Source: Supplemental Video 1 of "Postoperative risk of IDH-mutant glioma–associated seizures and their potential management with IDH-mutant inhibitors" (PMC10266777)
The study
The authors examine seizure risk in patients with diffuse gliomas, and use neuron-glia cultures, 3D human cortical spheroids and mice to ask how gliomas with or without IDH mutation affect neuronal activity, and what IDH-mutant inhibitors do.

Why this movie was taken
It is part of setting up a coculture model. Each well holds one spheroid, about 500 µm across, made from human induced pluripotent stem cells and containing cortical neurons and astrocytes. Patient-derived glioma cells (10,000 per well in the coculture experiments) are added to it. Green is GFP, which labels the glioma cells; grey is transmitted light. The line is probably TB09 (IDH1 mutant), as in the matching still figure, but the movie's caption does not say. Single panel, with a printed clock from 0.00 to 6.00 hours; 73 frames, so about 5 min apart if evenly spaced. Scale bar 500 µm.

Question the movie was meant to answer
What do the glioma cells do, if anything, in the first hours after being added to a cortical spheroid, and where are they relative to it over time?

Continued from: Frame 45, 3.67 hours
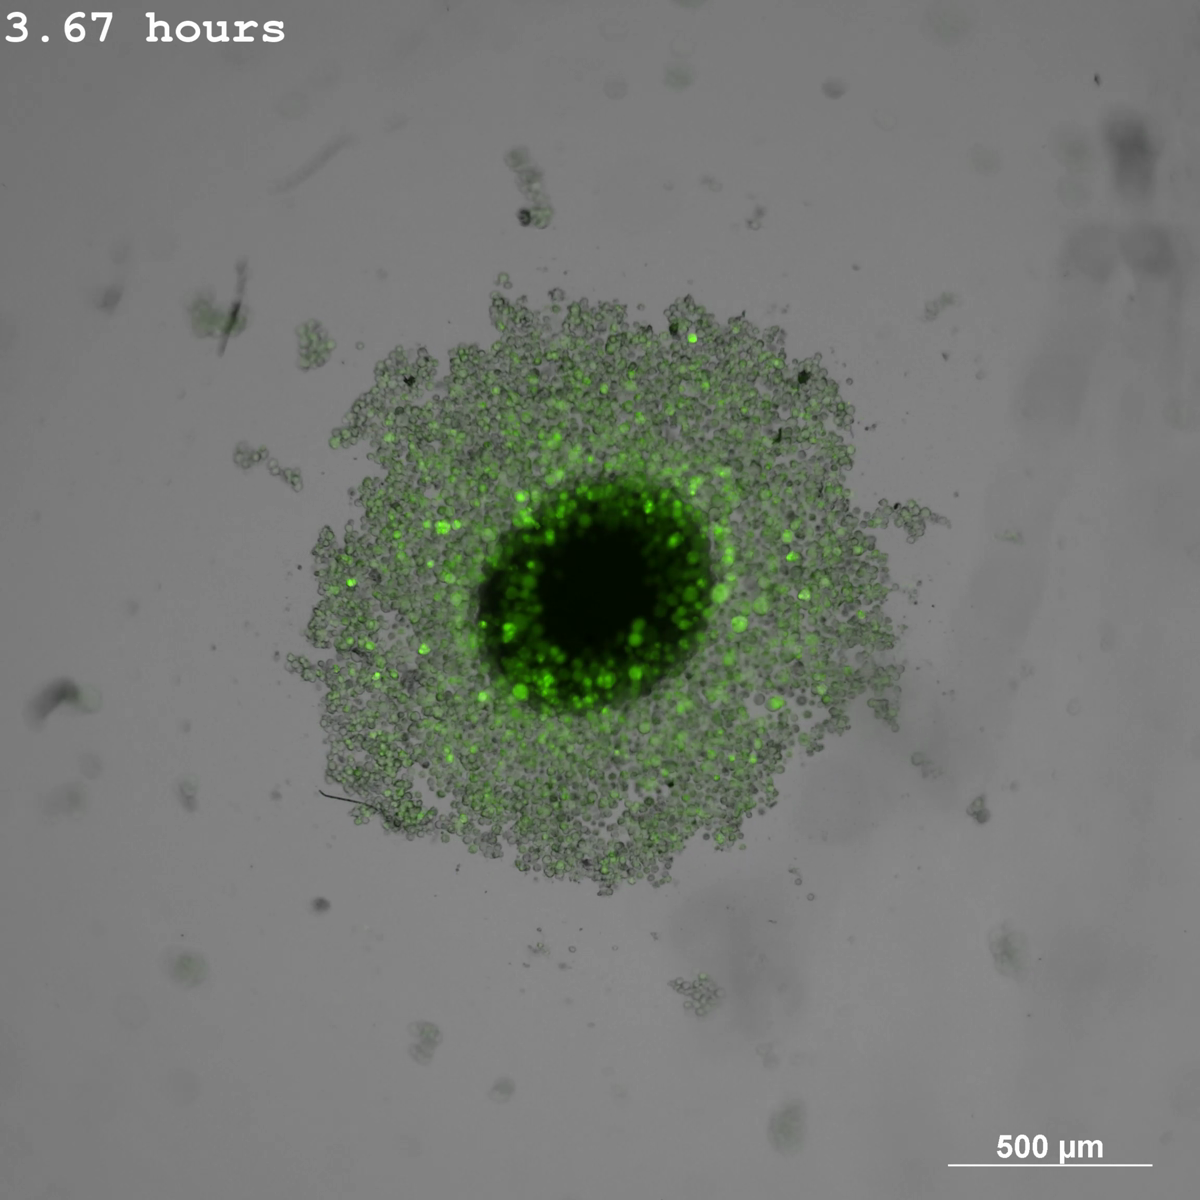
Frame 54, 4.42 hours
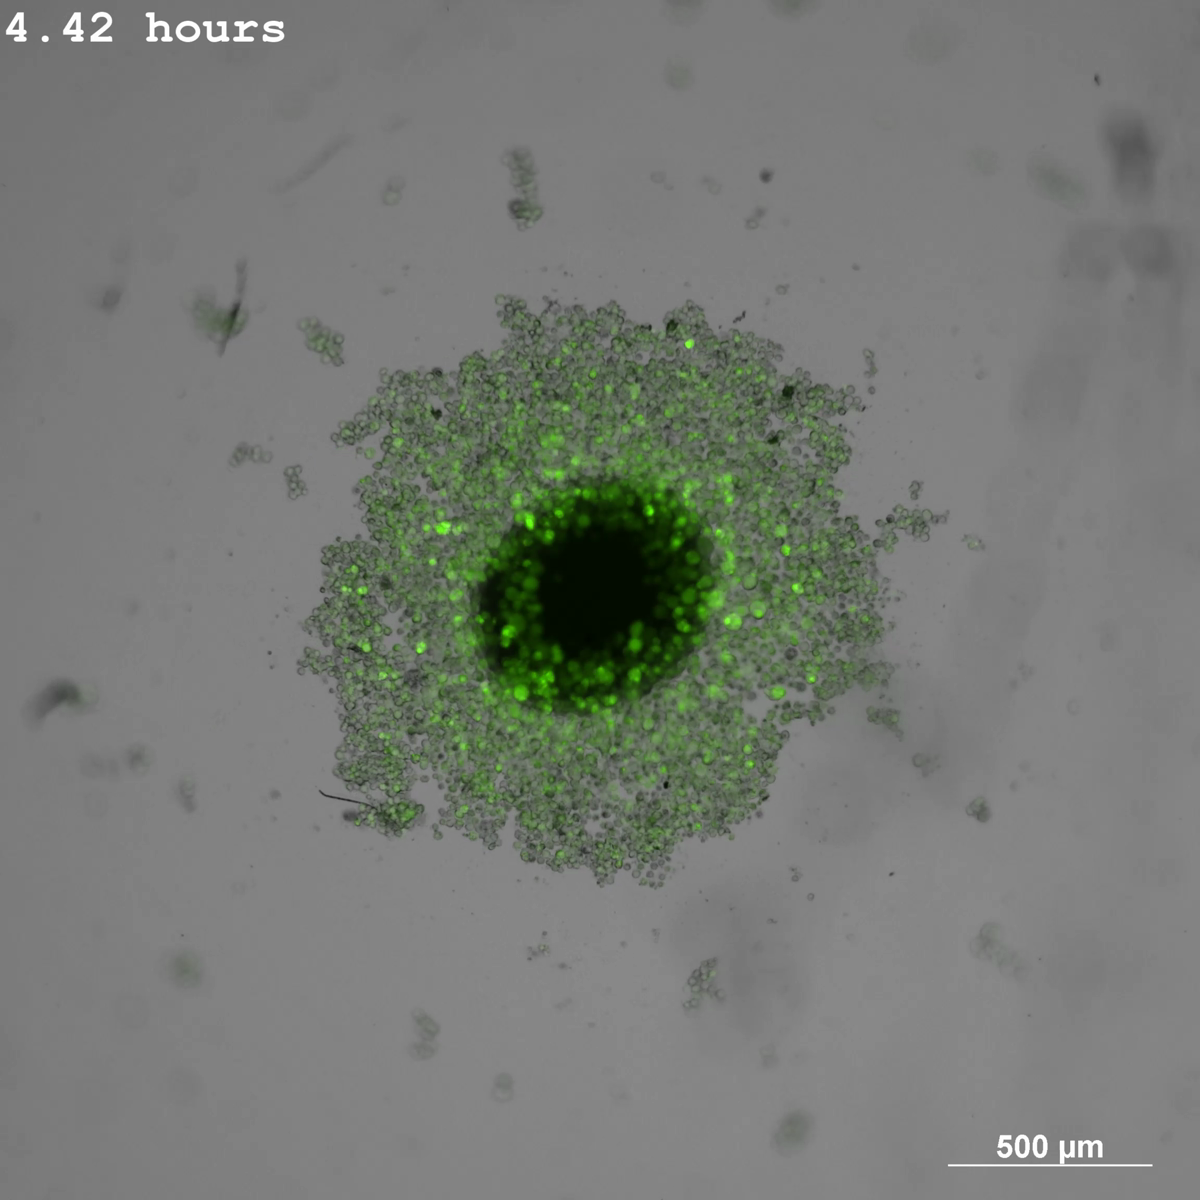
The glioma cells are now remodelling more than converging. The sheet narrows only slightly, to a little over 1.4 mm, while its cells gather into cohesive patches and its weak links give way. Below the spheroid on one flank, the strand joining the fibre-associated cells to the main sheet breaks, leaving a compact clump at the fibre's inner end and opening the gap behind it to the medium. On the opposite flank, an enclosed gap becomes a deep notch and a small clump is left outside. An outlying chain also resolves into two clumps. Such tearing fits cell-cell adhesion and cortical tension outcompeting weak grip on the well floor.

Movement is local and uneven: one dark particle is carried inward roughly 80 µm within about 15 minutes after 4.17 hours, while the bright marginal cell followed earlier advances only 10-15 µm. A local slip or release of tension probably explains this better than steady crawling.

Cells remain round, and GFP-positive cells around the unchanged spheroid show no clear inward spread.

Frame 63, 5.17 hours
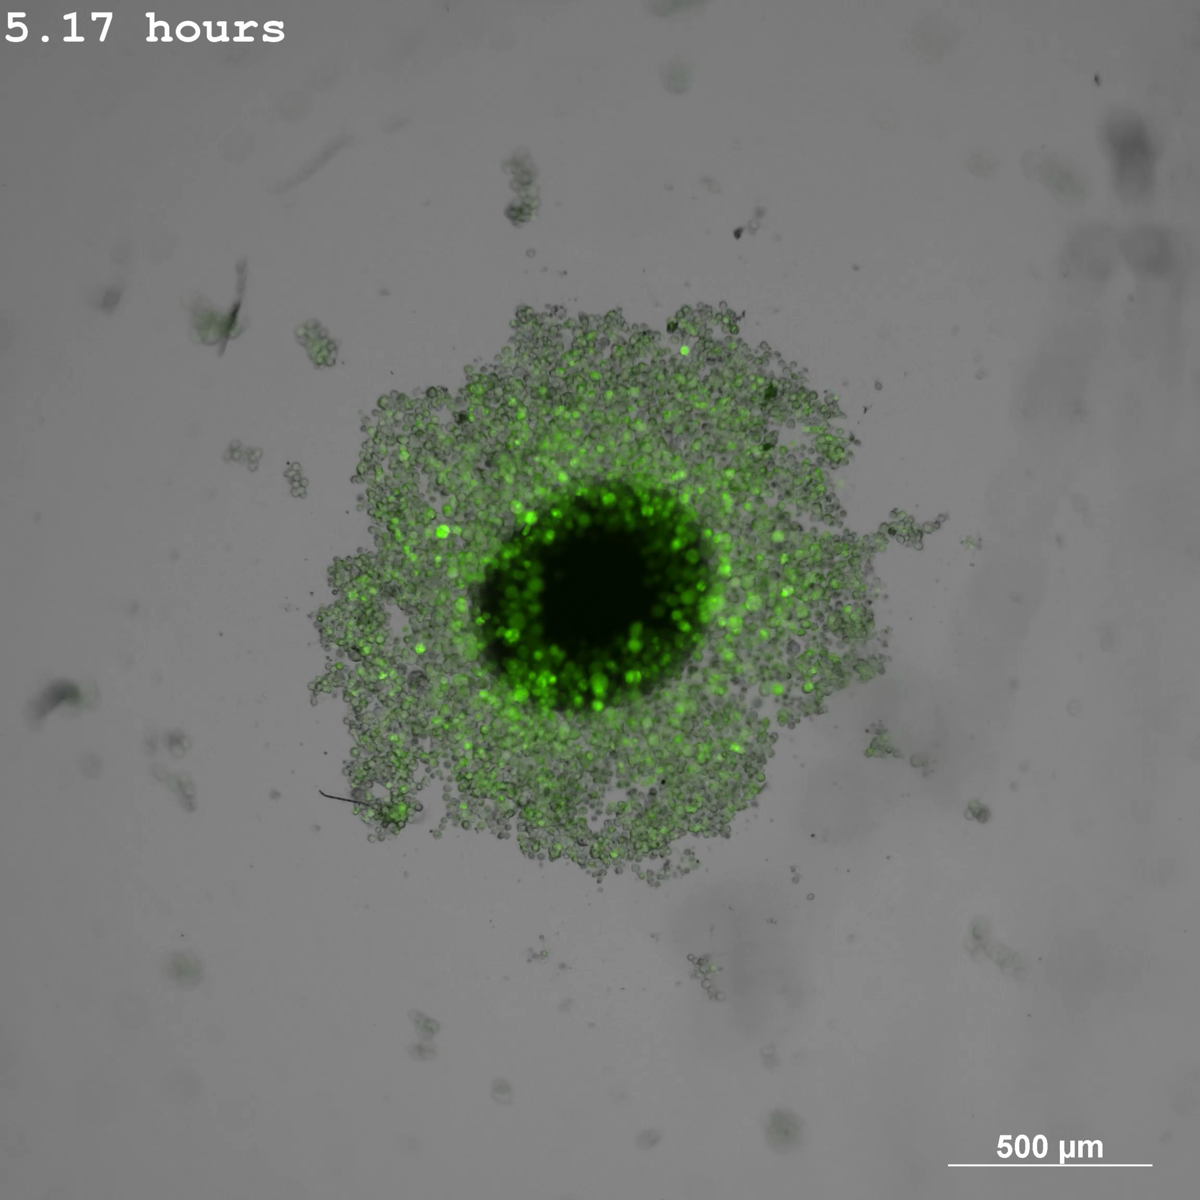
The glioma cells are consolidating locally while the layer as a whole barely shrinks, to about 1.4 mm. The clearest change is on the upper flank of the sheet, where a projecting arm folds into the margin and carries an embedded dark particle inward by about 65 µm. Most of that movement comes as one slip of roughly 40 µm between 4.50 and 4.67 hours, which fits a weak hold on the floor giving way and neighbours pulling the arm in through adhesion and cortical tension. The bright marginal cell followed earlier advances only about 20 µm.

Gaps widen or appear within the sheet, and an outlying aggregate compacts, so cells are still tightening into patches. Passive transport persists too: a free dark particle moves about 150 µm inward at a fairly steady pace, while a small cell group near its path barely moves. Settling or fluid drift therefore still contributes, and these cells probably grip the floor somewhat.

Cells stay round, and GFP-positive cells at the spheroid's unchanged rim show no clear inward spread.

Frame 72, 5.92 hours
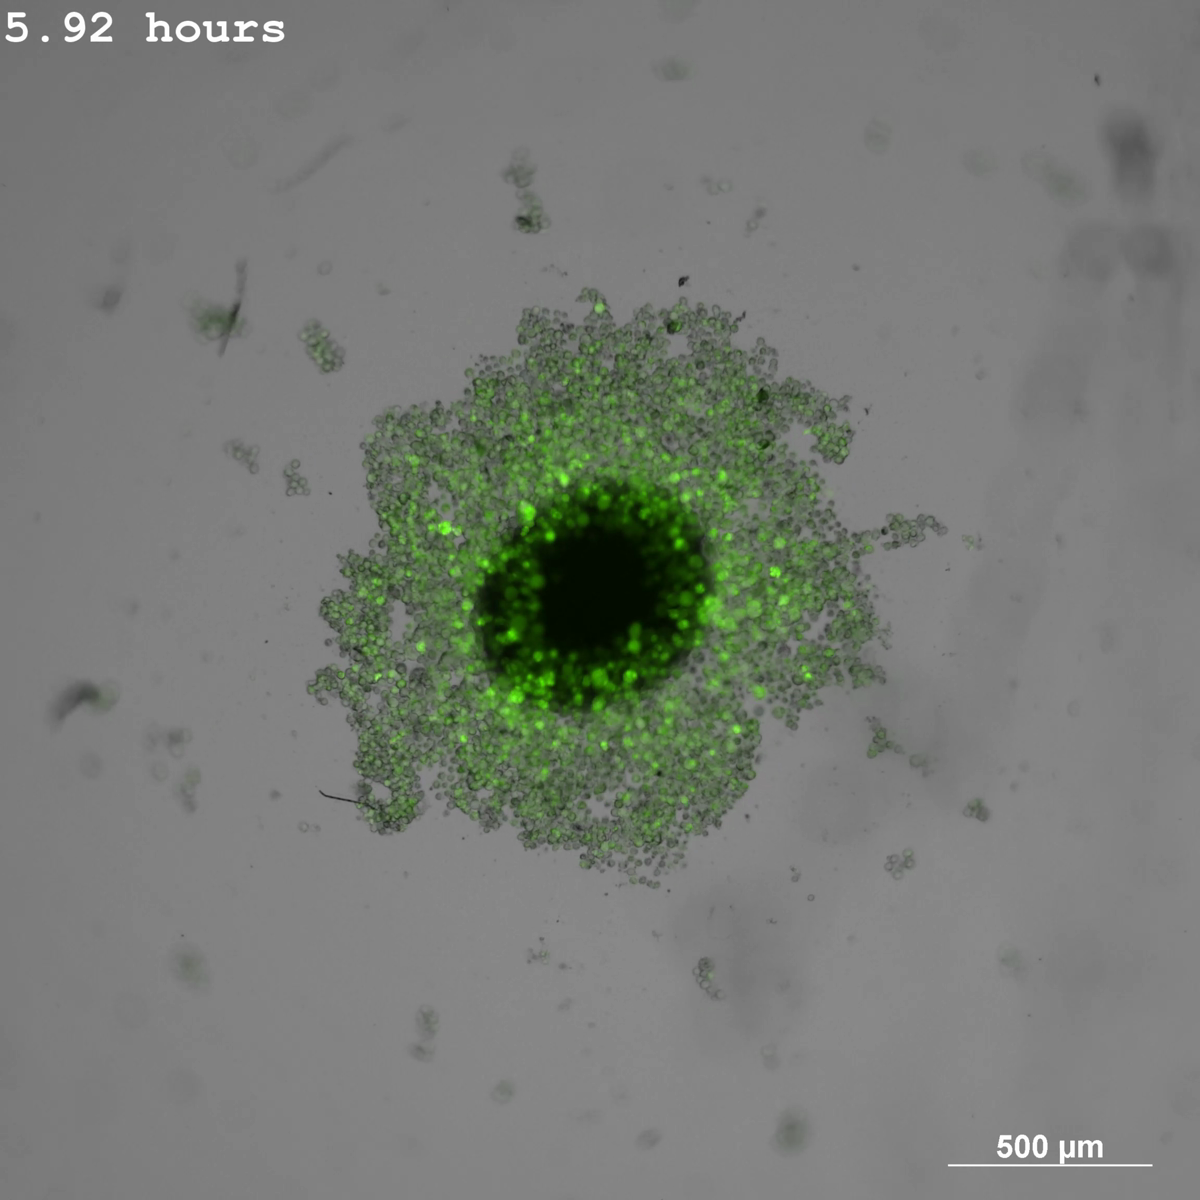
The glioma cells have nearly stopped gathering as a whole, and the sheet stays at about 1.4 mm across while its patches continue to reorganize. On the upper flank away from the fibre, an enclosed gap opens into a notch, leaving a compact clump at the end of a cell arm. Gaps elsewhere widen as parts of the margin retract. This fits adhesion and cortical tension tightening local groups while stationary parts grip the floor.

The bright marginal cell followed since the first hour vanishes between 5.34 and 5.42 hours. A small gap opens exactly where it sat, and its neighbours stay in place. The cell may have burst and lost its GFP, or been dislodged out of the layer; no rounded remnant marks the spot.

At about the same time, growth at the margin is passive: within some 15 minutes several small clumps come in from outside, one of them GFP-bright and travelling roughly 250 µm in about five minutes, too fast for crawling. It then stays on the margin. A free dark particle continues inward by about 180 µm.

The spheroid is unchanged, and the cells remain round, without visible processes. By nearly six hours the movie shows aggregation around and overlapping the spheroid, not demonstrable invasion.

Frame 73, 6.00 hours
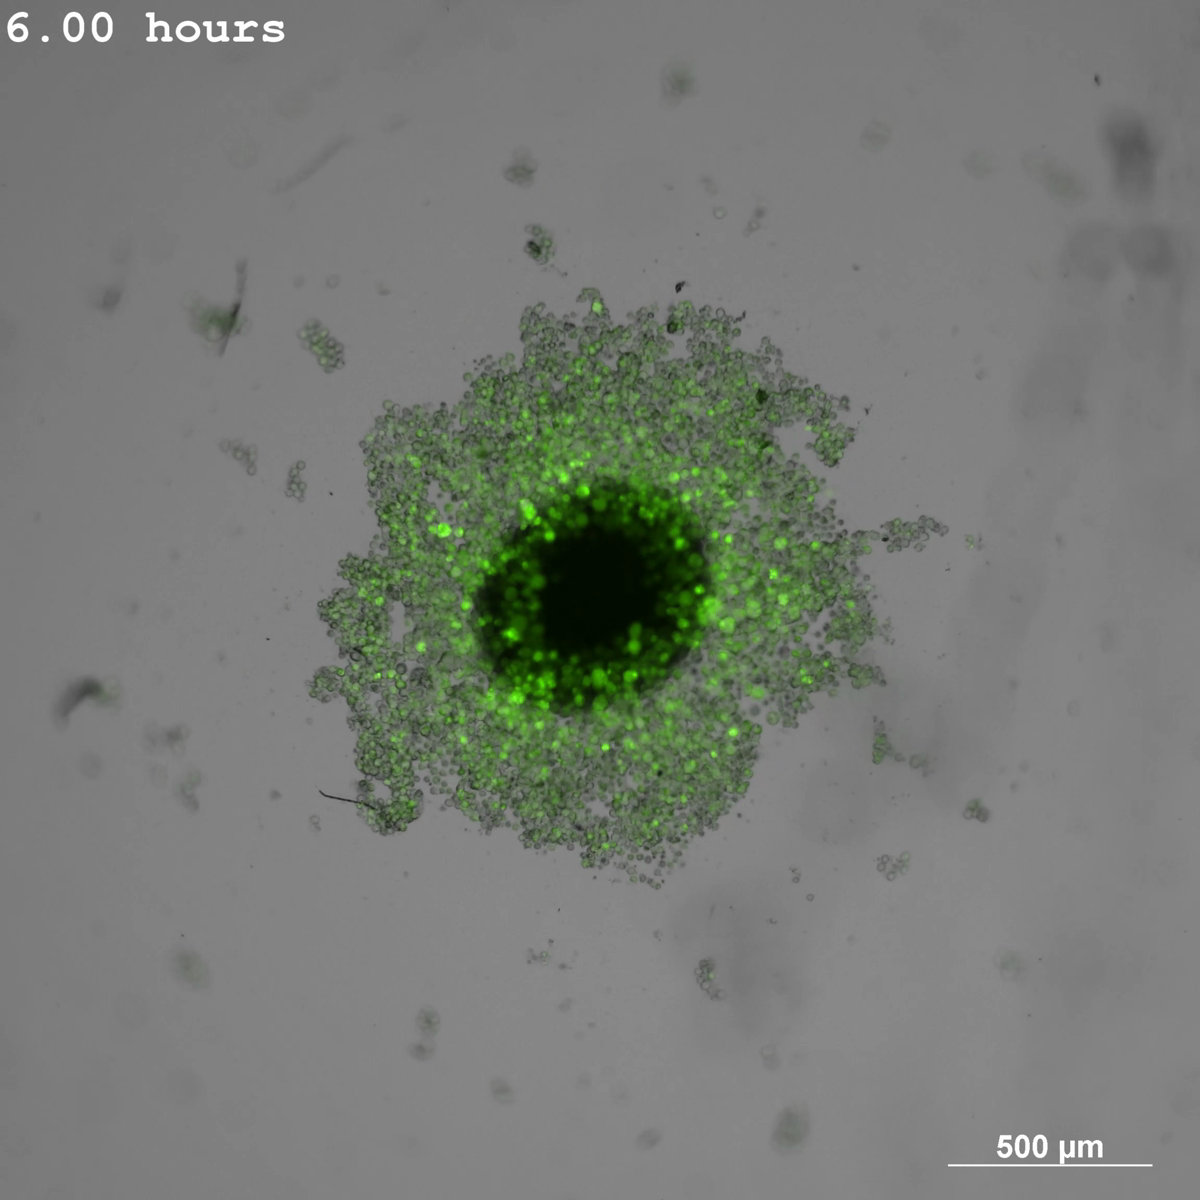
The glioma sheet is essentially unchanged over these last five minutes. It stays about 1.4 mm across, its notches and edge clumps persist, and GFP-positive cells around the spheroid shift only slightly.

The clearest event is outside it: an elongated aggregate separates into two. Its inner clump travels about 70 µm toward the sheet while the outer clump barely moves. At this speed, settling or fluid drift is more likely than crawling, and the separation suggests a weak link between the clumps, if they were firmly joined at all.

Across six hours, the added glioma cells gather from a loose carpet about 1.75 mm wide into a cohesive but patchy layer around and overlapping the spheroid, covering nearly 40% less area. More than half of the narrowing comes in the first 2.2 hours, followed by local clustering, probably through cell-cell adhesion and cortical tension, with passive transport contributing. Cells beside the spheroid are carried about 50 µm toward it, and a GFP-bright collar builds up along its edge, yet the ring over its rim does not reach further toward the centre. The cells still lack visible processes, and the spheroid keeps its shape; firm attachment and invasion remain undemonstrated in this projected view.

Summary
Glioma cells and a human cortical spheroid share a well. In tumours generally, glioma cells can adhere to one another and to matrix and invade by actomyosin-driven migration. Here, the added cells begin as a loose carpet of rounded cells about 1.75 mm wide around the spheroid. By 1.42 hours the carpet has drawn in to about 1.6 mm, each cell moving inward roughly in proportion to its distance from the spheroid. Inert particles also travel inward, so settling down a curved floor or fluid drift contributes.

From about 2 hours, clusters, notches and gaps suggest that neighbours are also pulling on one another, probably through new adhesions and cortical tension. The sheet reaches about 1.48 mm by 3.67 hours and 1.4 mm by 5.17 hours, then barely narrows, while arms fold, weak links break and patches tighten until 6.00 hours. The cells stay round, without visible processes, and the spheroid keeps its size and outline.

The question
The glioma cells gather into a denser, patchy layer around the spheroid, their edge moving roughly 200 µm closer on average. They surround it from the start: GFP-positive cells overlap its rim at 0.00 hours and still do at 6.00 hours. Cells beside the spheroid are carried about 50 µm toward it and GFP builds into a bright collar along its edge, but the ring over its rim does not spread further toward the centre.

The movie answers the question partly. Frames at 0.00, 1.42 and 3.67 hours clearly show gathering, and those at 5.17 and 6.00 hours show slowing with local remodelling. The projected view cannot separate attachment or invasion from cells lying above or beneath the spheroid. Without a spheroid-free well, it also cannot show that the spheroid attracts the cells; a sheet contracting toward its own centre would bring them to it anyway.

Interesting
1. GFP rises everywhere at first, then most beside the spheroid. Single bright cells gain about half again in 40 minutes, near or far, and roughly double by 6 hours. Just outside the spheroid's edge the signal rises about 3.6-fold, against about 1.3-fold in the sheet 400-500 µm away. Rebuilt GFP after dissociation, warming or focus may explain the shared rise; piling up of cells against the spheroid probably explains the extra. Confocal stacks with a constant reference dye, counting cells as well as intensity, would test this.

2. GFP-positive cells form a ring over the spheroid's rim, while its centre stays nearly free of signal throughout. Cells may occupy the wedge beneath its curved underside, with the contact patch excluding them. I am moderately confident that geometry contributes, but opaque tissue could hide cells above. Light-sheet imaging or cleared sections would locate them.

3. Large gaps and notches open while the sheet shrinks, and an arm slips about 40 µm between 4.50 and 4.67 hours. This resembles dewetting: in models of epithelial monolayers, the balance of contractility between cells and traction on the floor decides whether a sheet contracts or spreads [PMC8786814]. In epithelial spheroid assays, blocking E-cadherin or actin assembly impairs gathering, which takes 12 to 30 hours [PMC6361217], so six hours may catch only its start. I am fairly confident of the pattern, less of the mechanism. Blocking cadherins or myosin II, with inert beads and spheroid-free wells as controls, would separate active tension from drift.

